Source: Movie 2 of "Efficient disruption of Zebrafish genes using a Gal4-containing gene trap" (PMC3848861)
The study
The authors build a Tol2 transposon gene trap, GBT-B1, carrying Gal4-VP16 and a UAS:eGFP reporter. They insert it at random in the zebrafish genome, identify the trapped genes, and incross carriers to see whether homozygous embryos differ from normal.

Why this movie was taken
It documents one line, flr tpl19, with the trap in the first intron of fleer (flr), a gene involved in cilia biogenesis. The caption says the embryos are homozygous for the trap. Several whole embryos are seen in a single low-magnification view that appears to be transmitted light; no fluorescent marker is evident in the supplied frames. No wild-type siblings, panel labels, clock or scale bar are indicated. Embryo age, frame interval and real duration are not stated, nor is whether the embryos are touched or the dish is moved. The paper's text sometimes calls this line tpl10, apparently in error.

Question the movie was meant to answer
What do embryos homozygous for this insertion look like, and how do they behave, if at all, during filming?

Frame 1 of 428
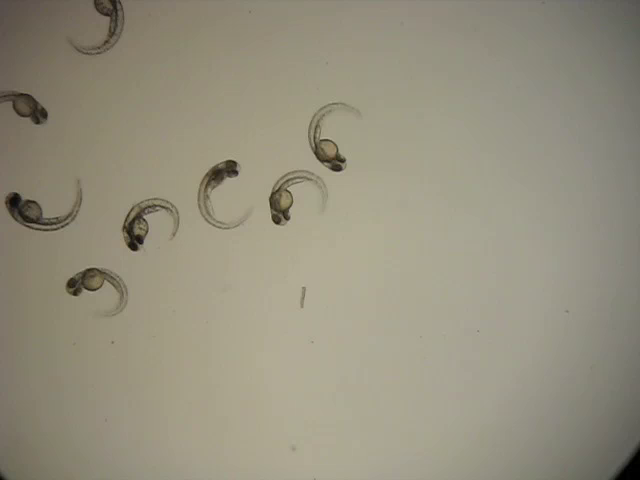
These hatched zebrafish embryos share a body axis bent toward the belly, as expected when cilia fail. Fleer is an intraflagellar transport protein (IFT70/TTC30 family), and earlier flr mutant work links it to ciliary structure and tubulin polyglutamylation. Normally, motile cilia in the brain ventricles and spinal central canal drive cerebrospinal fluid flow. In other zebrafish studies, that flow supports the Reissner fiber and signals from fluid-contacting neurons that straighten the trunk. The trap in intron 1 probably diverts splicing and depletes full-length Fleer; this movie asks what its loss does to body form and behaviour.

Eight embryos are in view, two cut off by the field edge. Wherever most of the trunk is visible, it forms a smooth C, and where the yolk can be made out it lies on the concave side, so the curl is ventral. Heads, pigmented eyes, yolk and a full-length tail have formed, so early patterning largely succeeded; I would guess about two days old. The same curvature in every assessable animal suggests a structural defect rather than a passing muscle contraction, but one still cannot exclude a contraction or show whether they can swim. Cilia, and kidney cysts known from flr mutants, are not resolved here.

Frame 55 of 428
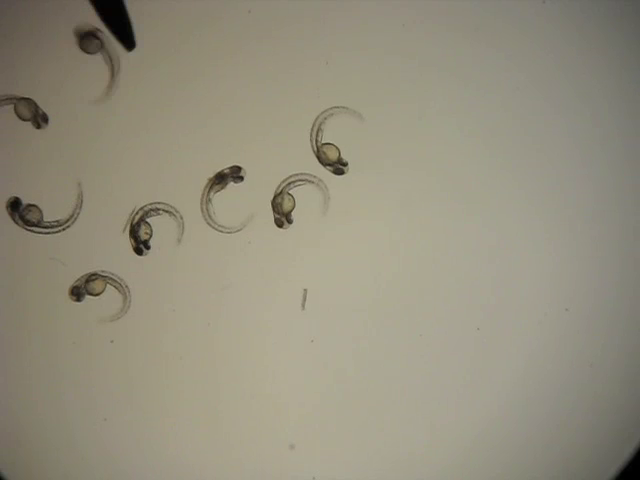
Touch makes one mutant contract hard, which shows that its ventral curl does not come from paralysed muscle. Left alone, all eight hold their curl without visible swimming or tail beating. The small shift of the group partway through is a nudge of the dish, since debris lying in it moves by the same step. Stillness alone is not a defect, since wild-type zebrafish of about this age also rest for long periods.

The embryo whose head lay outside the field is then pressed slightly inward, and in the next frame, with the dark probe tip beside it, its body has folded into a tight, blurred ring with head and tail together. One frame later it springs open, head and tail still blurred. A push would carry or rotate the body as one piece; closing and reopening this fast with no matching movement in the neighbours fits a muscle-driven escape bend. The yolk no longer seems to sit inside the ring, so the animal has probably bent sideways or rolled, and has not simply tightened its resting curl. In other zebrafish work, touch-sensing neurons drive such bends through hindbrain and spinal motor circuits. Whether swimming follows is not yet clear.

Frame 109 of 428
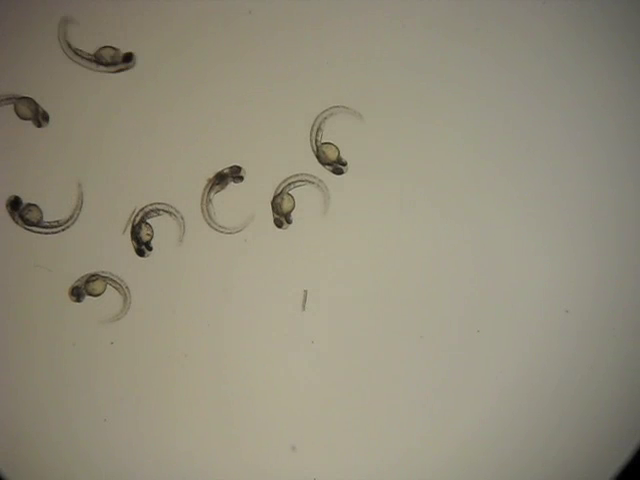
The touched embryo swims under its own power, but it circles on the spot instead of escaping. After the probe leaves, it turns head-first toward its own belly, always the same way round, through more than four full turns, at first about eleven frames per turn and then more slowly. Its middle stays within roughly a fifth of a body length while its seven neighbours stay put, so neither a push nor a current explains it. Its touch-sensing neurons, spinal motor circuits and trunk muscle therefore work well enough to sustain a long bout.

The ventral curl opens and closes again and again, but the body never straightens. The tail swings wide when the head is in profile and pulls in when the body tips enough to bring the far eye into view. This rocking is what left-right tail beats would produce in an animal lying on its side. The bent axis probably turns their thrust into torque, which would explain the constant turn toward the belly. A balance defect from abnormal ear cilia could contribute, but this cannot be tested here. True tail-beat rate cannot be read, because fast beats may be undersampled and the frame interval is unknown.

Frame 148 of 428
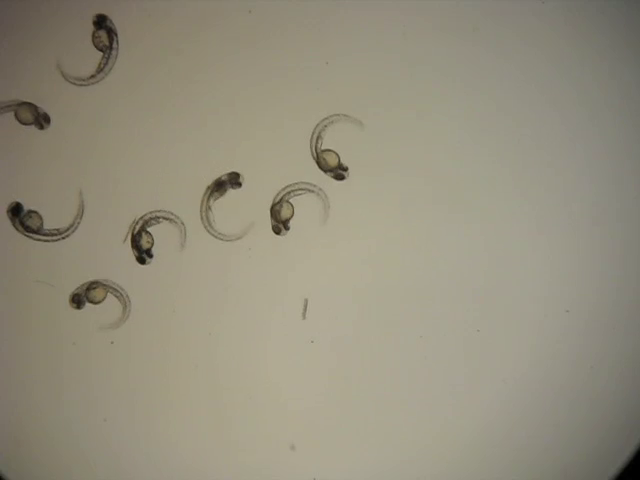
The touched embryo slows, ends its swimming bout and settles, still curled toward the belly. It makes about one and a quarter more turns, in the same direction as before but at little more than half the early speed. By about frame 131 it has stopped, and afterward it moves only in a shift shared with its neighbours as the dish is nudged. Its motor circuits can therefore both sustain a bout and wind it down without another stimulus. In wild-type embryos of about two days, touch also evokes a burst of swimming lasting a few seconds (PMC13642170), but that burst usually carries them away; this mutant rests almost where it circled.

Once swimming stops, the tail tip settles at a steady distance from the head, between the tight and open extremes it reached while swimming. The beating muscles were thus bending the axis both ways around a curved resting shape. That favours a structural axis defect over a bend made by the swimming contractions, although steady muscle tone cannot be excluded. The seven unstimulated embryos still show no swimming.

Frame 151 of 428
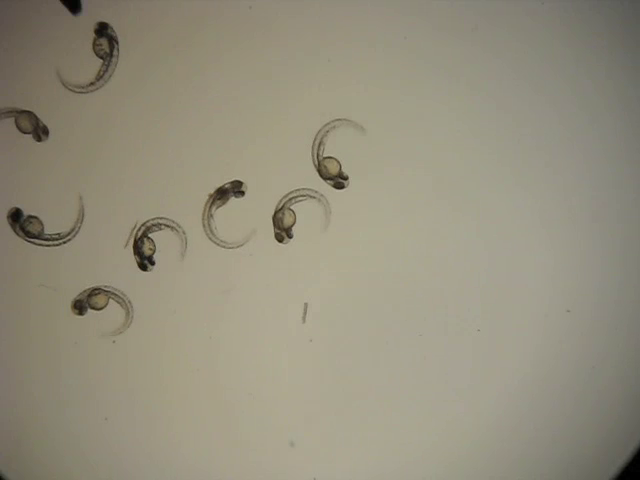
The mutants remain at rest while the dish is jolted under them, just before what looks like a second touch test. All eight shift by nearly the same small fraction of a body length, and debris lying in the dish takes the same step, so the dish itself has moved. The shift begins before the dark probe tip appears near the head of the embryo that circled earlier, so the experimenter probably knocked the dish while bringing the probe in.

No embryo starts swimming, and each ventral C travels essentially unchanged. This works as a useful internal comparison: displacement and vibration alone do not set the mutants circling, which strengthens the view that the earlier circling was muscle-driven and evoked by touch. Their silence does not demonstrate a sensory defect, because the jolt may be too gentle to trigger escape, and neither hearing nor lateral-line hair cells were tested. The probe has not visibly made contact yet, so no touch response can be judged.

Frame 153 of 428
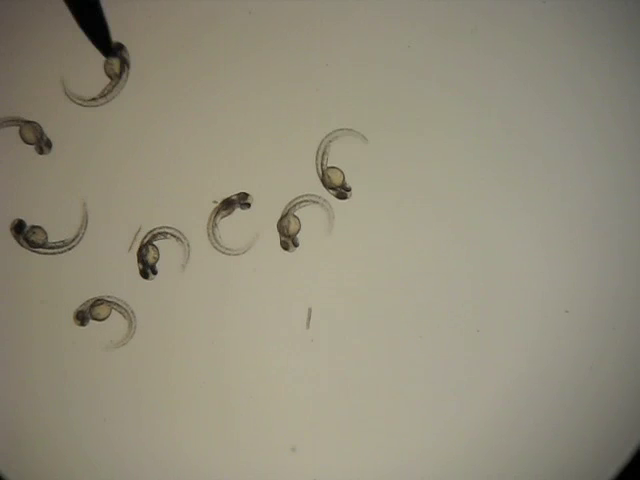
The probe now appears to touch the mutant that circled earlier, around its head and front yolk, but no escape has begun. The tip closes on the head and then overlaps it, and only then does this embryo move clearly farther than its seven neighbours. Its head shifts more than its tail tip, so the body swings by about twenty degrees with its ventral C nearly unchanged. That fits a rigid push better than muscle contraction, which would bend or blur the trunk as it did at this animal's first response. The neighbours shift again with the dish and sway a little farther in the water, without swimming.

In wild-type zebrafish, touch to the head excites trigeminal sensory neurons, which drive hindbrain escape neurons, including the Mauthner cells, and the spinal motor circuits. That pathway can respond within tens of milliseconds, but the frame interval is unknown and contact has only just become apparent, so the silence here is not yet evidence of a sensory defect.

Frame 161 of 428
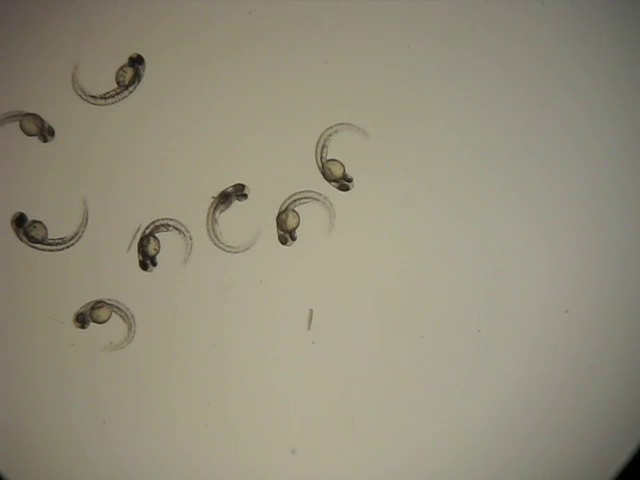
The touched mutant lets the probe push it without starting an escape, so the curled body moves as a passive, stiff object. Its head is displaced away from the tip and the whole animal rotates by roughly another thirty degrees. The gap between head and tail tip barely changes, and no tail beat or blur appears. The motion largely ends once the tip lifts off, and the embryo lies still after the probe has left. This supports a structural ventral bend that persists through handling.

At its first contact this same animal folded into a ring within a frame or so, so a comparable response would probably have shown by now. Its touch and motor pathways are therefore not lost; they simply were not recruited. The push may have been too gentle to bring trigeminal sensory neurons or hindbrain escape neurons to threshold, or excitability may still be low after the long bout. The neighbours only shift slightly and do not swim.

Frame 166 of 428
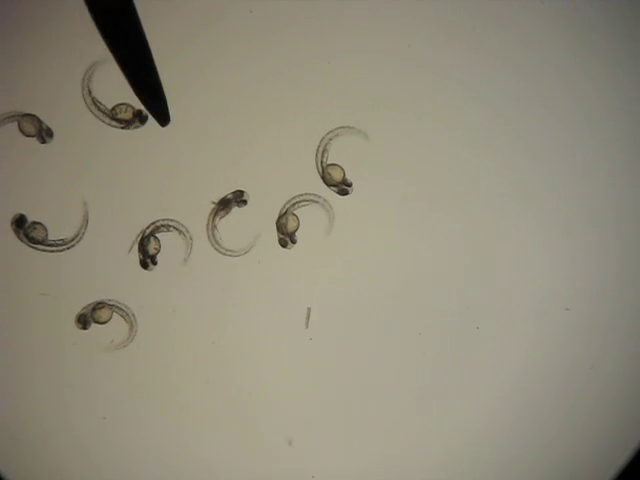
The same mutant takes a second, firmer push to the head, and its curled body swings round with the probe, still with no clear escape. It lies quiet until the tip reappears. The probe then sweeps across the head and front yolk, carrying the head along its path and turning the body by roughly sixty degrees. Blur is concentrated at the pushed head and yolk while the trunk stays fairly sharp, and the ventral C survives with little change. A muscle-driven C-start or tail beat should instead have bent or blurred the trunk and tail, so this turn is mostly mechanical.

Trigeminal endings in the head skin were probably deformed more strongly than by the first push, making a stimulus below threshold a weaker explanation for the silence. Even so, contact spans only the last two frames, and a delayed or brief response could be missed. The neighbours merely jitter together and do not swim.

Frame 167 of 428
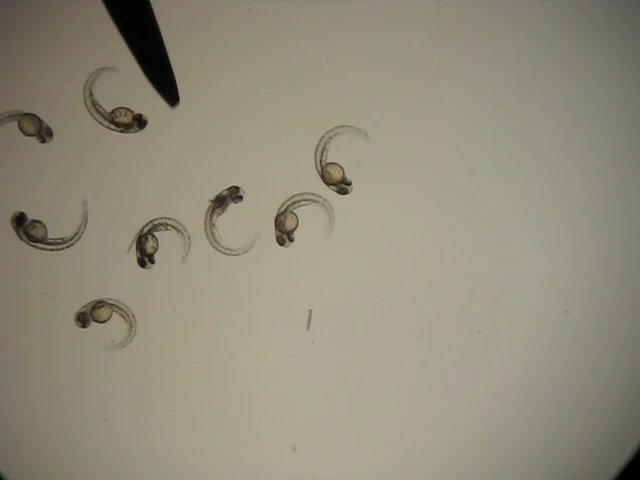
The second push ends without an escape having started: as the probe lifts clear of the head, the mutant stays in place, sharp from head to trunk, with no swing or tail beat. Its head hardly moves, so the turning stops when the push stops, which supports the reading that the probe caused it.

The tail end sits slightly nearer the head, making the ventral C look a little tighter. The curved body may be springing back after being pressed open, or the trunk may be tilting or contracting weakly; the probe also covered part of the tail tip before, so some of this is just uncovering. Only one frame has passed since contact, so a delayed, spinal-driven bout remains possible. The neighbours drift slightly and do not swim.

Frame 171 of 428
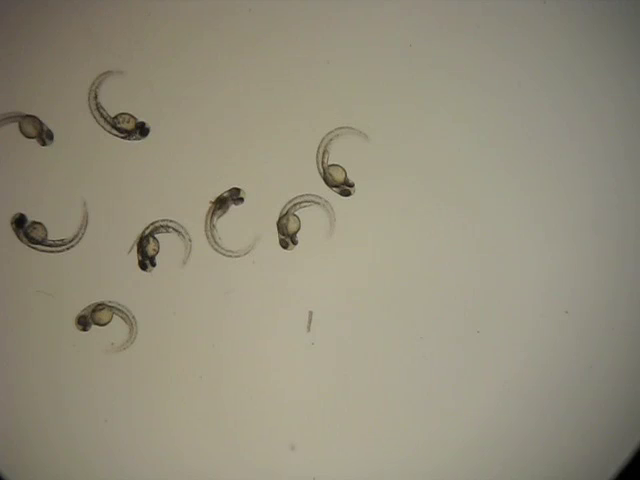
The touched mutant stays at rest as the probe withdraws and leaves the field, so the delayed bout I left open has still not appeared. It creeps a small fraction of a body length and rotates by a few degrees, with head, trunk and tail sharp in every frame. The neighbours shift the same way but less, so residual flow, strongest near the probe's path, probably accounts for most of this, with some settling after the push.

The ventral C holds its form without contact, and the slight tightening I noted does not progress, which makes a developing muscle contraction less likely than recoil or tilt. The bend again looks like the body's resting shape.

Two head pushes have now produced no visible escape in the same animal that swam after its first contact. A fixed loss of touch sensing or motor output cannot explain that; contact site, stimulus strength, fatigue after the long bout or habituation could. One animal cannot show which.

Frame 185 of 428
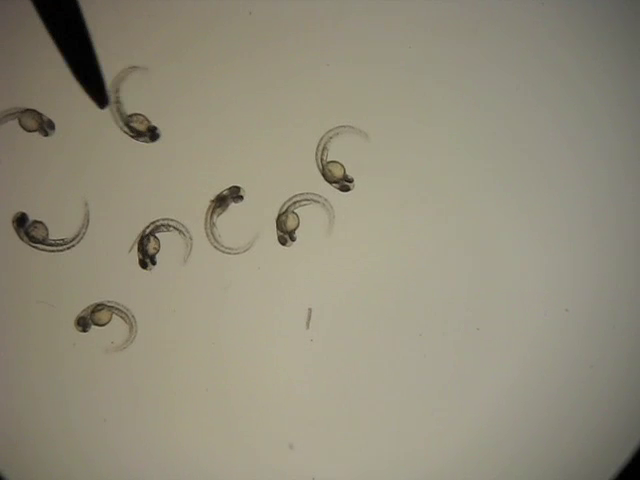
The probe now tests the trunk rather than the head of the same mutant, which engages a different sensory route. In other zebrafish work, trunk touch at about this age is detected mainly by Rohon-Beard neurons in the spinal cord, which relay to spinal and hindbrain escape circuits. The tip first comes right up against the curved back and retreats without the embryo moving; that may have been a near miss or too light a touch.

On its return the tip presses the back of the trunk. The trunk shifts away from it, farther than the head, and trunk and tail blur while the head stays sharper. A push at mid-body would do this, but blur there also fits a muscle contraction just beginning, so the next moments must decide. The ventral C persists. Before contact the embryo only crept and turned slightly, probably carried by flow, and the other seven remain at rest.

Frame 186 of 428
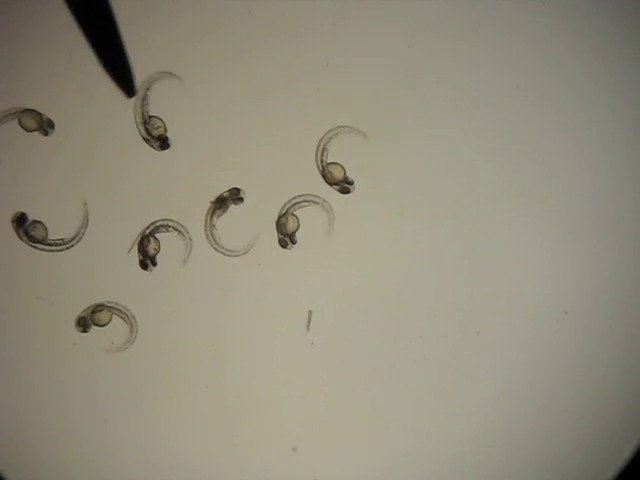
The mutant is still being carried by the probe, and no muscle-driven escape has clearly begun. The tip stays against the back of the trunk and advances with it. The tail swings farthest and the head least, so the body turns by about twenty degrees, as expected from a push behind the heavy head and yolk. The head-to-tail-tip gap is almost unchanged. A C-start would probably have bent the trunk sharply and brought head and tail together, so the blur I left open in the last note now looks mostly mechanical, although a weak contraction or a bend toward the viewer could be hidden in it.

The ventral C again rotates as one piece, consistent with a structural bend. Rohon-Beard endings in the trunk skin are probably being deformed, but contact is only about one frame old, so a response could still follow. The other seven embryos barely shift and do not swim.

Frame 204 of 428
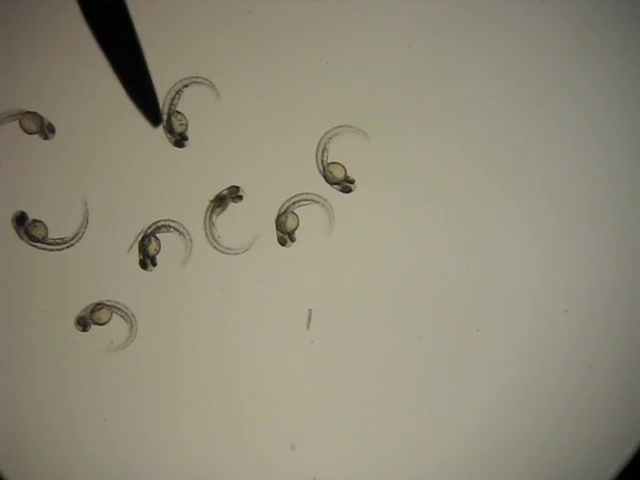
The mutant answers repeated touches to its back with no visible escape, so the response left open after the first trunk press has not come. Once the probe lifts, the body lies sharp with no tail beat and turns only slowly, probably through residual flow. A second approach stops at or just short of the front trunk, and the embryo shifts only slightly.

The tip now presses behind the head, level with the yolk. The head moves farther than the tail and the body turns back the other way by about fifteen degrees, so the turn follows the contact point, as expected of a passive, stiff body. The ventral C is almost unchanged.

Contact now lies near where trigeminal and Rohon-Beard territories meet, yet neither visibly triggers swimming. In zebrafish, these neurons sense touch through free, non-ciliated endings, so Fleer loss should not silence them directly. This animal also swam after its first contact, so a weak stimulus, fatigue or habituation is a likelier guess than a fixed sensory loss. A brief twitch could be missed, but a sustained bout like its first would not. The other seven stay at rest.

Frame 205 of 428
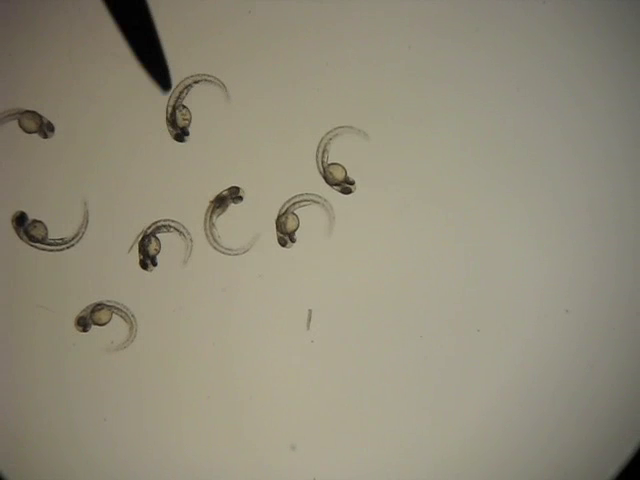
The touched mutant still starts no visible escape as the probe moves from behind the head to the back of the mid-trunk, at or very near the skin. The body shifts by a small fraction of its length and turns by roughly ten to fifteen degrees, with the tail end moving most. That suits a push, or water displaced by the probe, acting farther back. The slight shift of the head toward the tail follows the probe's path and could be drag or flow.

Head, trunk and tail are all sharp. The gap between head and tail tip widens only marginally, whereas a C-start would probably close or blur it. The ventral C therefore again moves nearly as one piece, which supports a structural bend.

If the tip is in contact, Rohon-Beard endings farther along the trunk are probably being stimulated, but one frame is too short to judge a response. The other seven embryos do not swim.

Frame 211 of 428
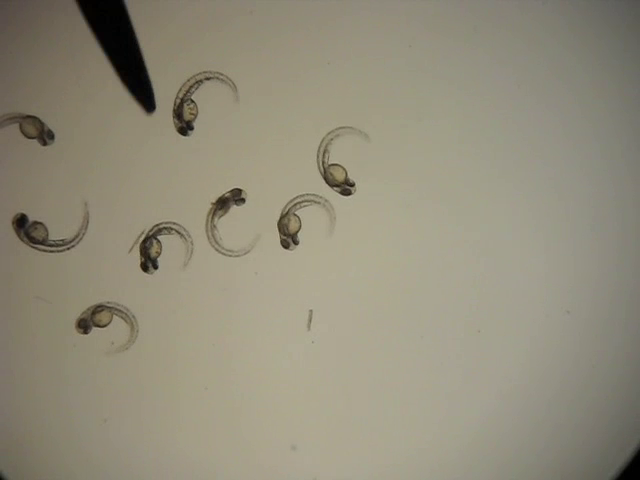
The touched mutant again shows no visible escape after the mid-trunk approach; it drifts passively and settles. As the probe lifts off, the body slides a small fraction of its length in the direction the tip is leaving, then nearly stops. That suits water drawn along behind the probe better than swimming, which would probably carry the animal on and blur the tail. Head, trunk and tail stay sharp, and the ventral C travels almost unchanged.

The tip is now returning toward the back of the head and yolk region, with a visible gap still left. The embryo shifts slightly away just as the tip comes near, probably pushed by displaced water. Lateral-line hair cells could sense such flow, and unlike the touch neurons they carry a cilium (the kinocilium), but this weak, uncontrolled stimulus cannot test them. No new touch response can be judged before contact. The other seven drift only slightly and do not swim.

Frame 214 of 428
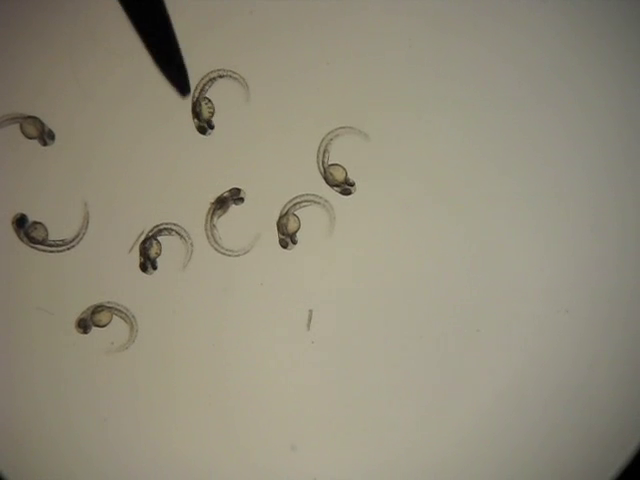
The mutant is pushed sideways by a new touch along its back, still without a visible escape. The probe tip first passes beside the head with a gap, and the embryo hardly moves. It then closes on the back of the head and yolk region, and only as it slides up to the front trunk, at or very near the skin, does the body shift by roughly a quarter of its curled length. The shift is away from the tip, with the head moving farther than the tail, as a push near the front would produce.

Head and trunk stay sharp, with no tail beat. The head-to-tail-tip gap narrows slightly, probably because the thin tail lags in the water or the body tilts; a weak contraction is possible, but a C-start would likely close the gap much more. The ventral C otherwise persists.

Rohon-Beard endings in the front trunk skin are probably being stimulated, but contact is at most about two frames old, so a response could still follow. The other seven do not swim.

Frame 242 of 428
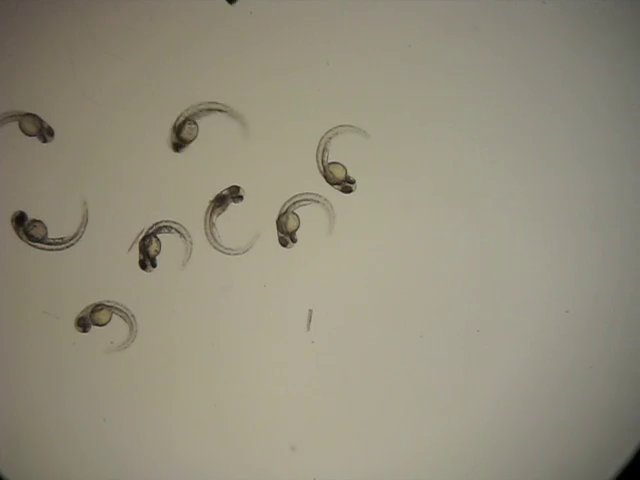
The mutant that had stopped answering touches now swims again, circling nearly on the spot. The previous touch drew no visible bout: the head-to-tail gap returns at once to its resting size and the body lies sharp and still. The probe then comes round from the tail side, and by frame 228, with its tip at or very near the body, the animal has folded within one frame into a tight blurred ring, much as at its first contact. It springs open and turns head-first toward its belly, in the same direction as its first bout, through at least one and a half turns by frame 242, with the tail still beating. The other seven barely move, so neither a push nor flow explains this.

Its sensory, spinal and muscle pathway therefore still works, and the silence through the middle contacts was temporary. Stimulus strength, contact site or recovery from fatigue or habituation could each explain it. The ring could be a C-start-like bend combined with a roll, since the yolk no longer lies inside the curl. The curl tightens and opens during swimming but never straightens, so thrust again seems to become turning instead of escape.

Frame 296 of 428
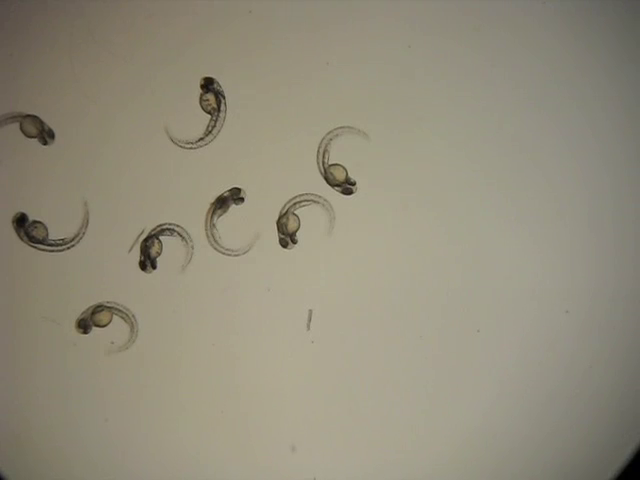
The mutant keeps circling with no further stimulus, then slows, stops and rests, so its motor circuits again sustain and end a bout. After the probe has gone it makes about three and a half more turns toward its belly, always the same way round, slowing from about nine frames per turn to about thirteen. By about frame 288 it lies sharp, and through the bout its middle has stayed within roughly a third of a body length.

The body rocks about its long axis as it swims: the head alternates between profile and a tipped view that shows both eyes, and the tail pulls in as the body tips. Yet the belly always faces the inside of the circle, so the animal never rolls right over. Rocking of this kind fits left-right tail beats in an animal lying on its side, and steady circling fits a bent axis better than tumbling from an ear-based balance defect, without excluding one. The ventral curl both tightens and opens beyond its resting form during swimming and then returns to nearly the same head-to-tail gap as before the bout. That fits muscle and water forces flexing an axis whose resting shape is curved. The other seven stay still.

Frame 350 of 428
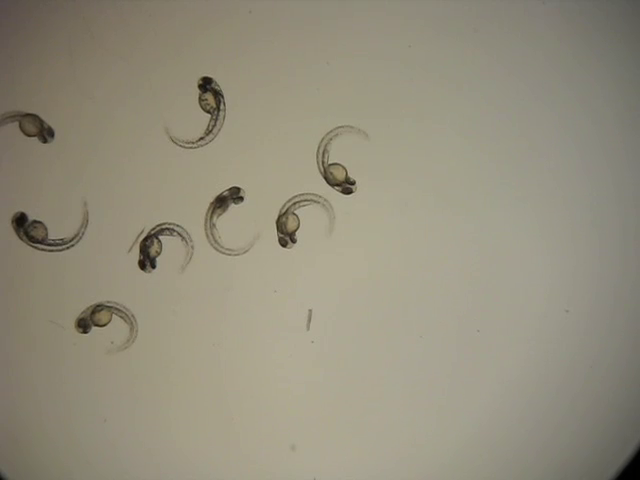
All eight mutants rest without visible swimming or tail beating, and with no probe in view. The embryo that circled last lies sharp and in place throughout, so its bout has truly ended and its motor circuits do not restart on their own in this interval. Rest between stimuli is also normal for wild-type embryos of about this age, so the quiet is not itself a defect.

The swimmer's ventral curl neither opens nor tightens further, so the form it settled into is its stable resting shape. All the assessable neighbours keep their curvature too. A shape this constant, in animals at rest and well after handling, again favours a structural axis bend, probably from lost ciliary function, over a passing contraction, although steady muscle tone remains possible. Only one animal has been tested, and it has swum twice; these quiet frames add no further test of touch response.

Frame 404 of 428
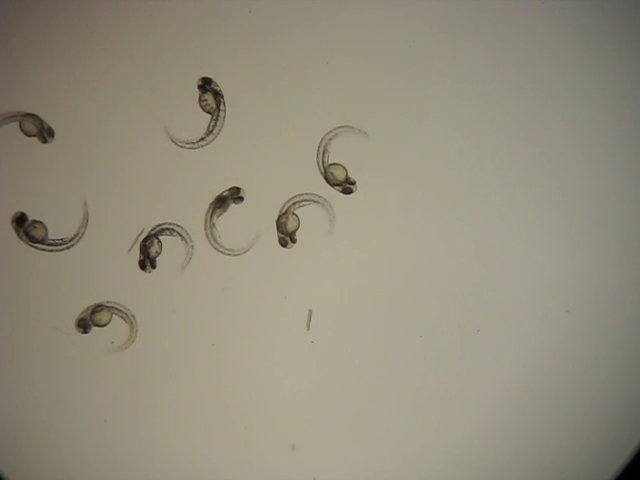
The mutants stay at rest, with no probe in view and no visible change in position, orientation or ventral curl in any of the eight. No swimming bout occurs: the animal that swam earlier shows no change in pose and none of the blur that accompanied its two bouts, and every head and tail tip keeps its place.

Even the shared shifts seen earlier have stopped, so dish and water are now nearly still and the curvature is held without flow, handling or swimming. This adds to the case for a resting axis shape set by structure, probably following loss of cilia-driven cerebrospinal fluid signalling, though steady muscle tone is still not excluded. The quiet says nothing new about touch sensing, and wild-type embryos of about this age also lie still between stimuli.

